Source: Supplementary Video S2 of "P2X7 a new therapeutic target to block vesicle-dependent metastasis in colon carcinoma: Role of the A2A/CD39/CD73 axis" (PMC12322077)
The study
The authors work with mouse (CT26) and human (HCT116) colon carcinoma cell lines, mice and patient samples. They ask how P2X7, a cell-surface receptor for extracellular ATP, relates to extracellular vesicles and tumour spread.

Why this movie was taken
It applies to the human line HCT116 the live-imaging test also done on CT26 cells. Living cells on a glass coverslip are filmed by confocal microscopy and stimulated with the P2X7 agonist BzATP (300 µM); no antagonist is listed for this movie. Red is FM4-64, a plasma membrane dye. The second dye, quinacrine, stains ATP and nucleic acids; the paper calls it green, but it appears cyan in these frames. Single panel, 141 frames, total time course 30 min (about 13 s per frame if evenly spaced). The paper says imaging began before stimulation (time 0), but the frame of BzATP addition is not given. No clock or scale bar is visible in the frames supplied.

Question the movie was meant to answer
Does P2X7 stimulation change the membrane and the quinacrine-stained content of HCT116 cells or their surroundings, and if so how and when?

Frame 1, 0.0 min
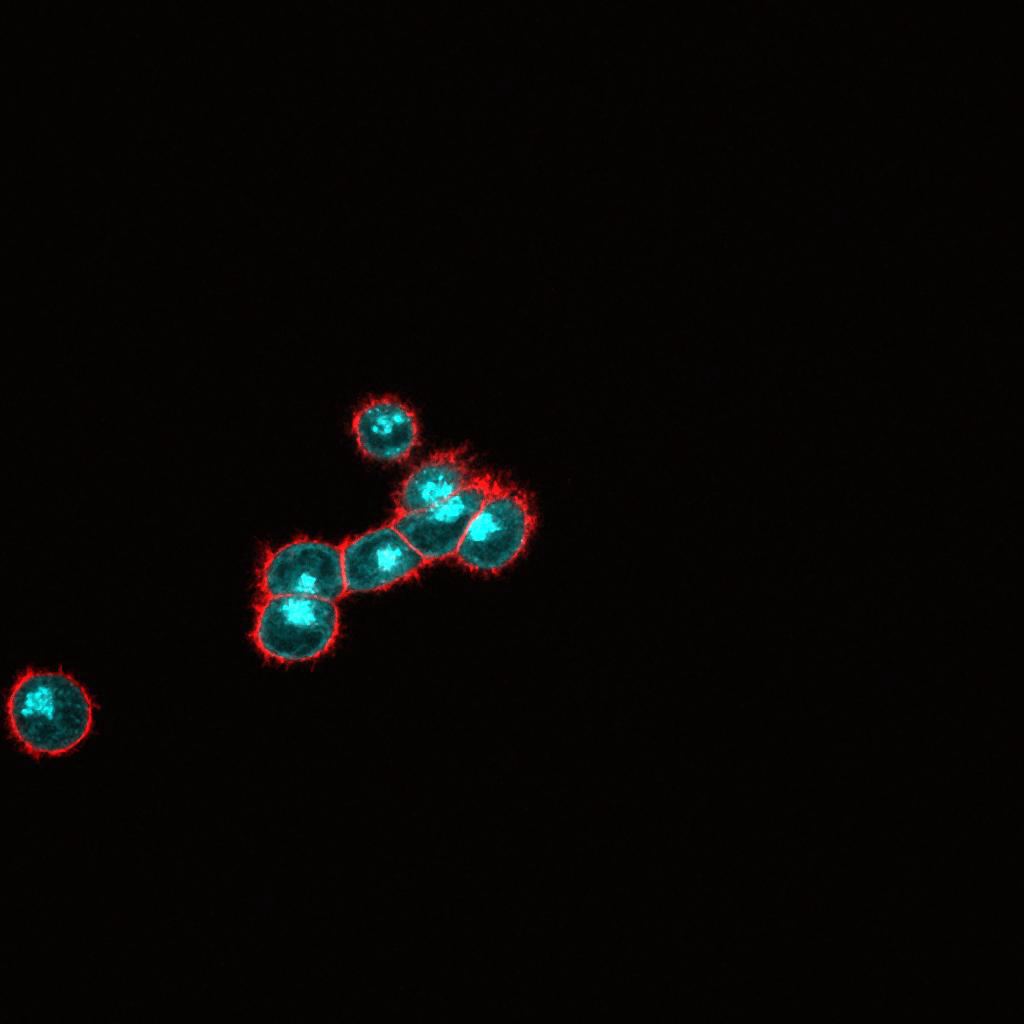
These HCT116 colon carcinoma cells are at rest with intact surfaces: six adhere in a chain and two sit alone, all rounded and not yet spread. FM4-64 inserts into the outer leaflet of the plasma membrane and outlines each cell as a continuous rim with fine spikes, probably microvilli or retraction fibres, while contacts between neighbours are smooth and thin. Almost no FM4-64 lies inside the cells, so little dyed membrane has yet been internalised.

Quinacrine, a weak base, accumulates in acidic compartments, including lysosomes and ATP-storing vesicles. Here it marks a compact cluster of granules in most cells, probably beside the nucleus near the centrosome, over a fainter signal through the rest of the cell. In several touching cells the clusters face the shared border, perhaps reflecting shared polarity or recent division.

P2X7 is a trimeric cation channel that opens at high extracellular ATP, letting Na⁺ and Ca²⁺ in and K⁺ out. In other cells, its activation drives lipid scrambling, blebbing, vesicle shedding and lysosome exocytosis. BzATP will test whether these cells respond similarly. For now I see no large blebs or obvious released material in the surrounding medium, which fits an unstimulated baseline.

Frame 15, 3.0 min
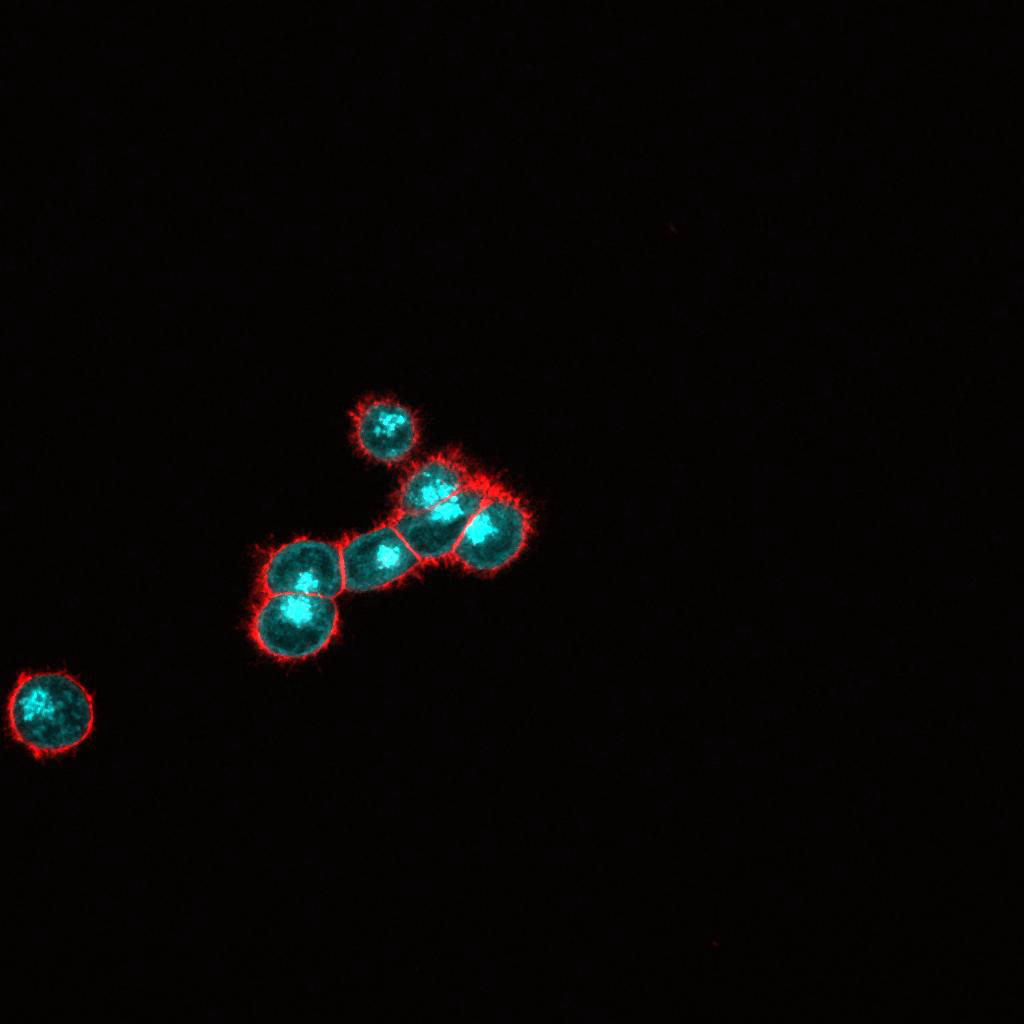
The cells stay essentially at rest for these three minutes. They keep their shapes and junctions, no blebs form, and the quinacrine-stained granules remain clustered inside each cell without an obvious loss. The granules shuffle slightly within their clusters, as expected of living organelles carried along microtubules, although small focus changes could look similar.

The surface spikes rearrange but stay attached. Their FM4-64 fringe looks slightly fuller around the chain, perhaps from continuing dye insertion, actin-driven protrusion or a small focus shift, so I would not call it a P2X7 response. FM4-64 still stays largely out of the cytoplasm, so little dyed membrane is being internalised and the plasma membrane remains intact.

A few isolated FM4-64-positive specks appear briefly far from the cells. They could be drifting membrane fragments or dye aggregates, and none is seen leaving a cell. Either BzATP has not been added, or its effects have not yet become visible.

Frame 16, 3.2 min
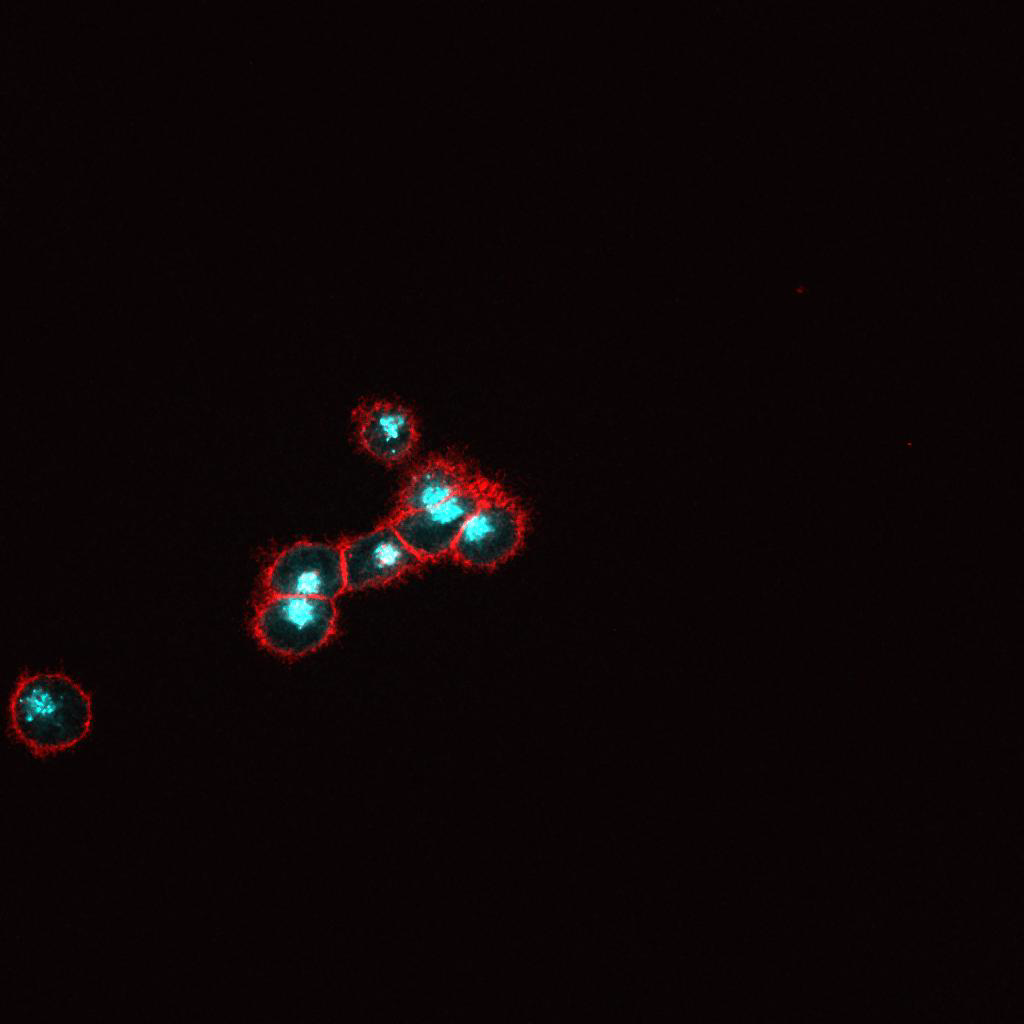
All the cells lose about 40-70% of their diffuse quinacrine signal within a single step, while the bright granule clusters stay in place. The acidic stores therefore seem to keep most of their dye, which argues against mass lysosome exocytosis. The fainter pool, probably dye loosely bound to cytoplasmic and nuclear nucleic acids, is what dims.

The plasma membranes change in the same step. FM4-64 forms a fuzzier fringe and the rim of the distant isolated cell dims by about a quarter, yet in the same channel the empty medium brightens two-fold and the granule cluster of the middle cell about 2.5-fold. Clusters that brighten together with empty medium are better explained by a change in gain or display exposing quinacrine bleed-through than by membrane internalised within 13 s.

Both dyes dropping at once fits fluid being added, perhaps BzATP, and diluting them, but a change in acquisition could do the same. Dye loss through newly opened P2X7 is possible, though nothing here shows it. Contacts hold, no blebs form and no particles appear in the medium, so a P2X7 response remains unproven.

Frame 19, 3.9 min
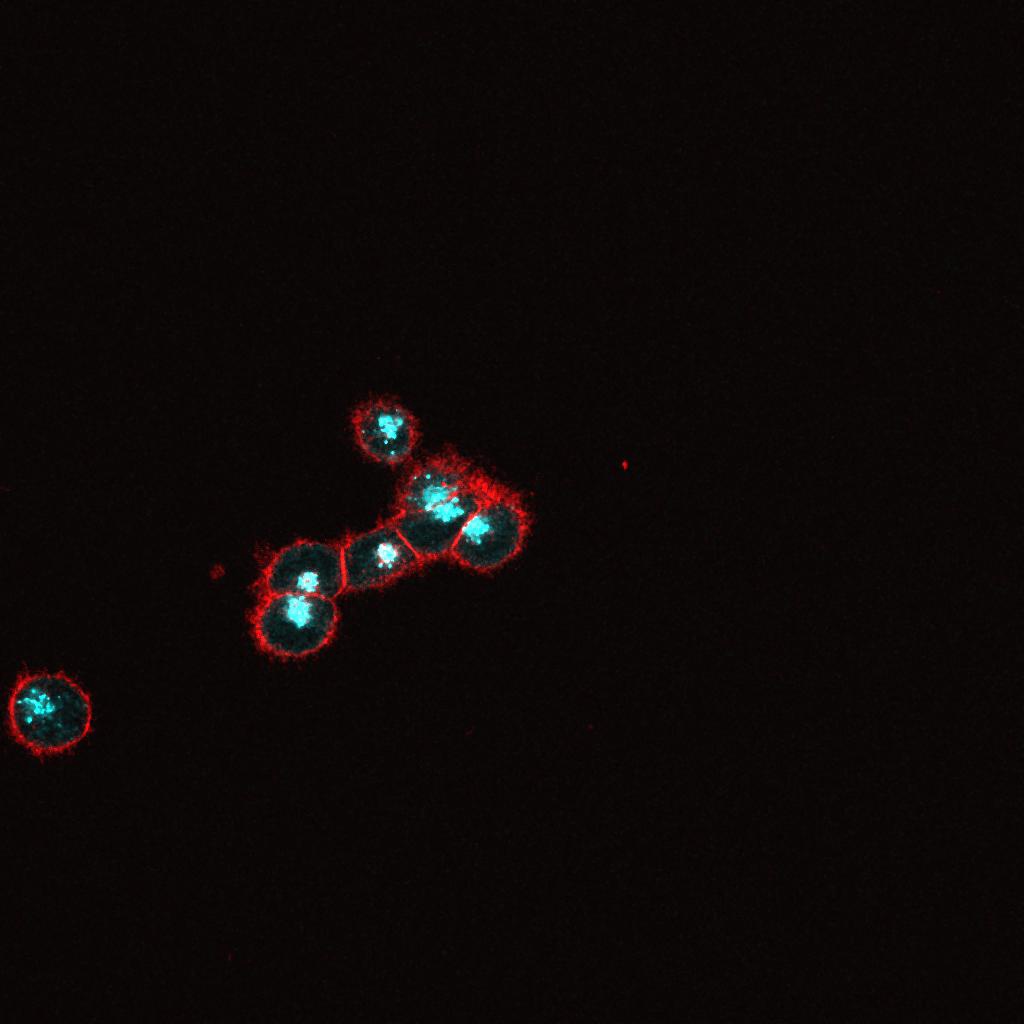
The cells hold steady after the sudden dimming: junctions and outlines persist, no large blebs form, and the bright quinacrine-stained clusters stay inside. The diffuse quinacrine pool does not keep draining either. A single step followed by a plateau fits a change in acquisition, dilution or focus better than continuing dye loss through P2X7.

Within the stores, individual granules now stand out around several clusters, especially in the upper cell of the chain and the isolated cell nearest it. Vesicles are probably moving locally along microtubules, although a small focus shift could also resolve them; none is seen reaching the surface or fusing with it. FM4-64 signal still overlaps the middle cell's cluster, but it stays level with the raised signal of the empty medium, so bleed-through remains likelier than uptake.

A fuzzy FM4-64-positive body without obvious quinacrine appears beside the lower pair only at 3.9 min. It could be a shed vesicle or membrane fragment, but it arrives without visible budding from a cell, so drifting debris is equally plausible.

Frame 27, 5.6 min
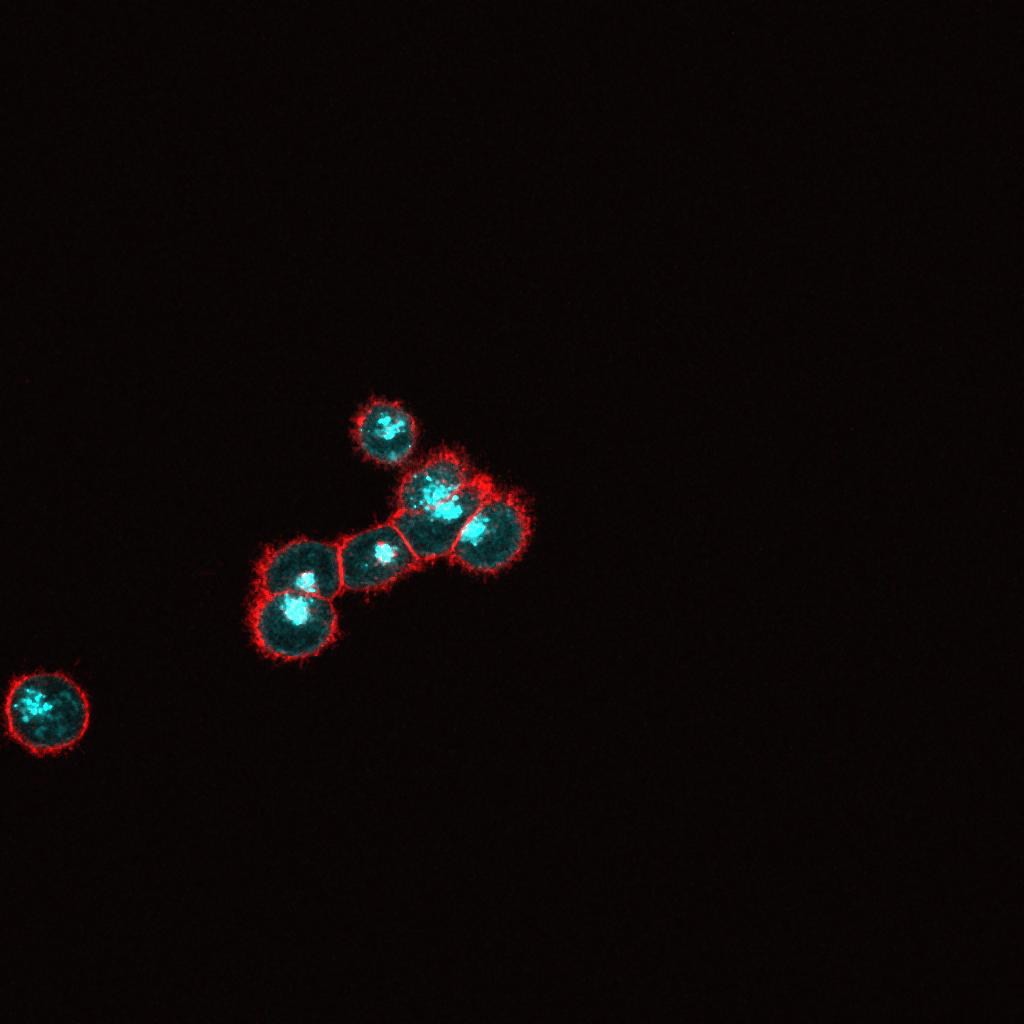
The cells regain part of their diffuse quinacrine signal, brightening gradually in the cytoplasm and over the nuclear region of all the cells while the granule clusters stay bright and in place. This weakens the idea of lasting dye loss through P2X7, and a one-time change in acquisition settings explains a gradual return less well. More likely, quinacrine is re-equilibrating after a disturbance of the medium, or focus is recovering. Some dye might also be leaking from acidic stores into the cytosol, but the clusters show no matching loss, though their brightness may be too saturated to reveal a small one.

The FM4-64-stained surface projections look sharper, especially on the upper chain cell, whose rim is also clearer, so a focus shift probably contributes. Junctions hold and no large blebs form. The fuzzy body beside the lower pair was gone by 4.1 min, favouring drifting material over a vesicle held at the cell surface. A clear P2X7 response is still not visible.

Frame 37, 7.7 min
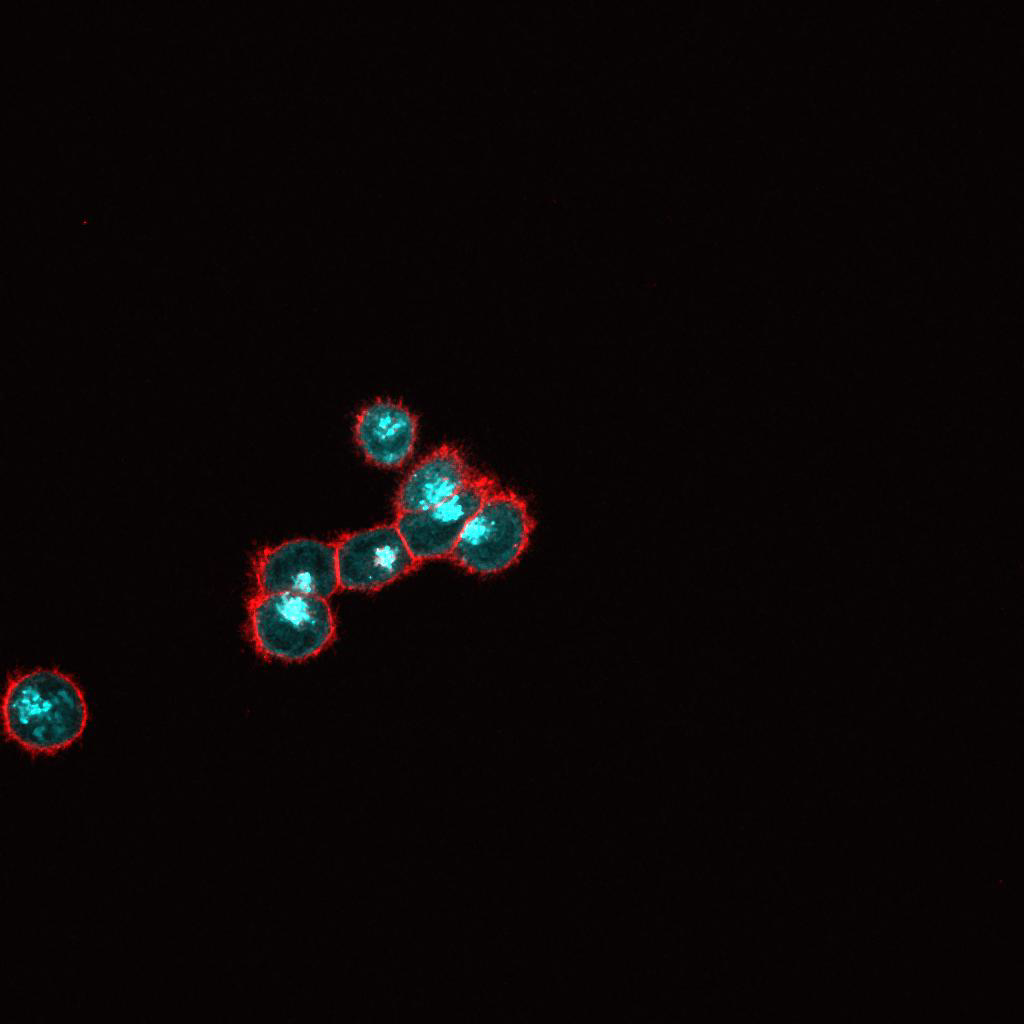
The cells keep regaining diffuse quinacrine signal, slowly and without leaving their resting state. The rise is clearest in the small isolated cell, which now exceeds its starting level, and in the upper chain cell, which is back at its own. The other cells have reached roughly two-thirds to nine-tenths. In the distant isolated cell, faint curved bodies beside the granule cluster become more distinct, perhaps mitochondria or nucleic acid-rich regions of the nucleus. Because the dye is still accumulating or redistributing, the plasma membranes are probably not leaking it on a large scale. A slow focus drift could add to the effect.

The granule clusters remain inside the cells, with only local rearrangement and no visible fusion at the surface. FM4-64 overlap persists in the middle cell and lower pair without spreading, so progressive endocytosis is not evident. Surface projections shift but stay attached, junctions hold, and no blebs form. Single FM4-64-positive specks come and go far from the cells, with no visible origin. If BzATP was added near 3.2 min, more than four minutes have passed without an obvious P2X7-driven membrane response.

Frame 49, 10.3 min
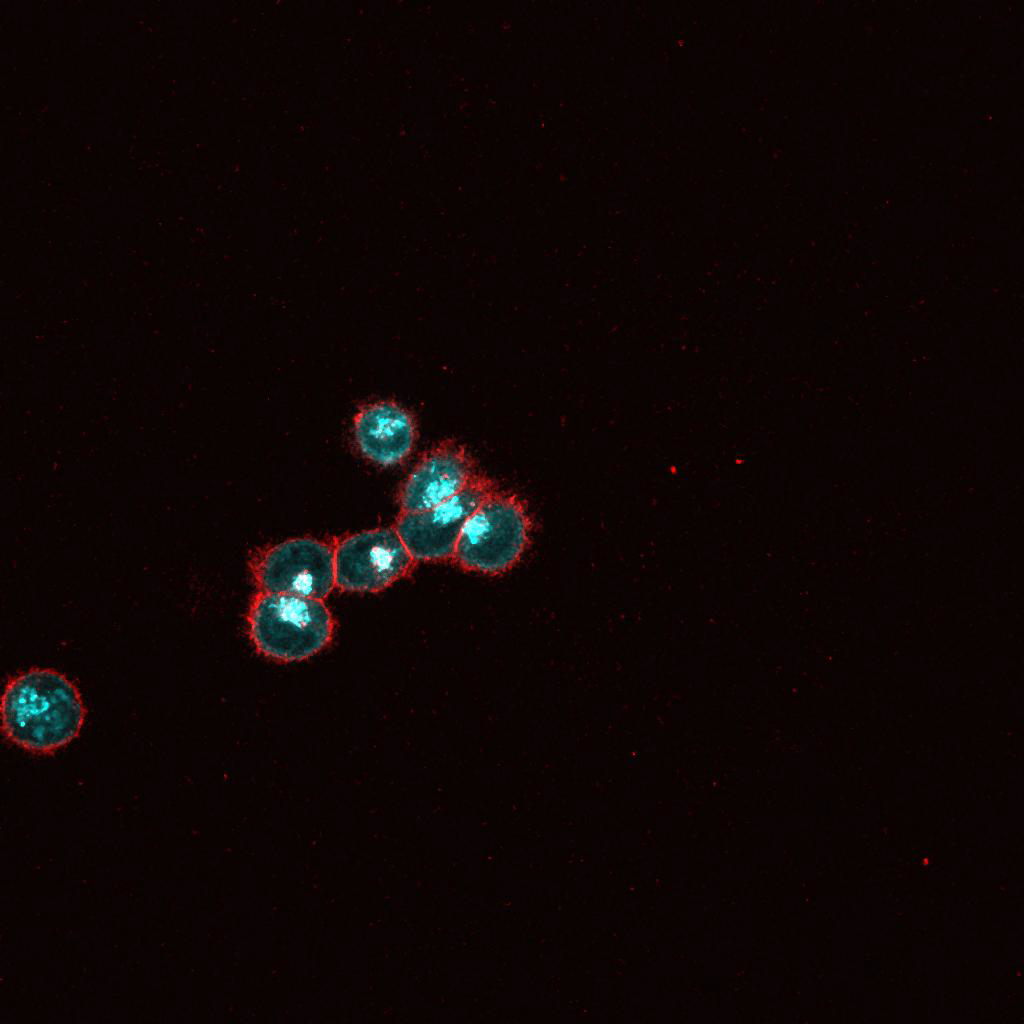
The cells and their medium are abruptly disturbed at the end of this interval. They stay quiet until about 9.4 min, a few FM4-64-positive specks appear by 9.9 min, and between 10.1 and 10.3 min the specks increase almost ten-fold while a faint FM4-64 haze fills the medium. Because this material appears almost at once across the whole field, even far from any cell, mixing has more likely stirred up debris or dye aggregates than the cells have shed it all. Either this disturbance or the step at 3.2 min could be BzATP addition; unlike that step, this one leaves the diffuse quinacrine pool almost unchanged.

The plasma membranes look dimmer and their fringes more diffuse, so higher detector gain alone does not explain the haze. The quinacrine-stained granules stay sharp, which argues against a large focus shift and leaves FM4-64 redistributing into the medium as a possibility. A faint cloud of specks beside the lower pair could be shed vesicles, but no budding is visible. FM4-64 overlap strengthens in the granule clusters of the middle cell and lower pair as the empty medium brightens, so bleed-through again explains it better than uptake. Quinacrine stores remain inside, junctions hold, and no large blebs form.

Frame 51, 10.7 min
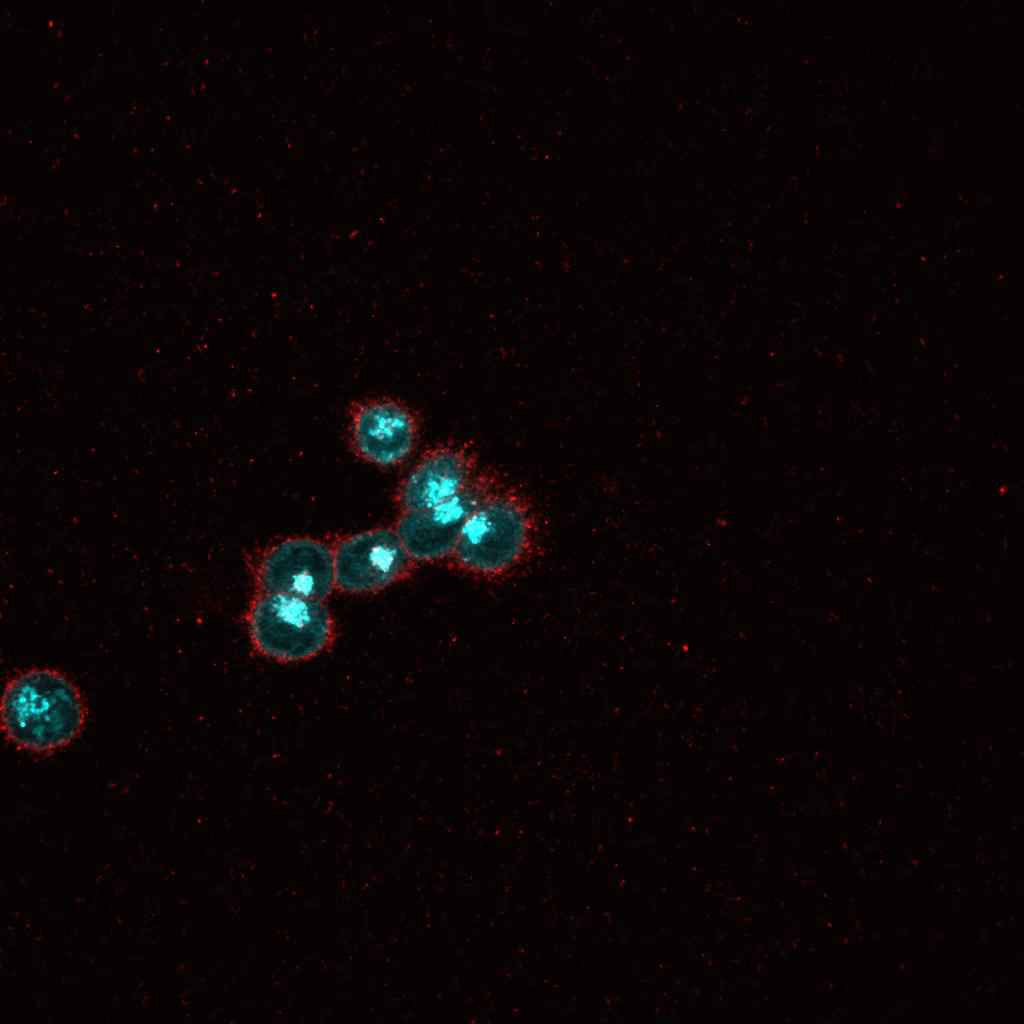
The cells rapidly lose FM4-64 from their plasma membranes as FM4-64-positive particles multiply around them, from about 80 to nearly 500 in the field. Within about 25 s the contact between the middle cell and its lower neighbour falls to half, the contacts of the upper chain and lower pair fade almost to nothing, and the outer rims break into a granular halo, broadest around the upper end of the chain. The brightest objects now lie in the medium, so display scaling may dim the cells. But the contacts fade more than the bleed-through in the clusters and the granules stay sharp, so scaling or focus alone is unlikely.

In other cells, P2X7 opening triggers microvesicle shedding within seconds to minutes, and the halo could reflect this. The particles are also about 1.5 times denser around the cells than elsewhere in the same zone of the field, which fits material leaving the cells. However, they are plentiful far from any cell and no budding is resolved. FM4-64 inserts reversibly and is positively charged, so it may instead be leaving the membranes and aggregating with negatively charged BzATP, if BzATP arrives now rather than at 3.2 min.

FM4-64 overlap in the granule clusters falls with the empty medium, as bleed-through would. Quinacrine stores remain in place, the diffuse pool slips only slightly, and the cells stay rounded and in contact without large blebs, so bulk granule release is not evident.

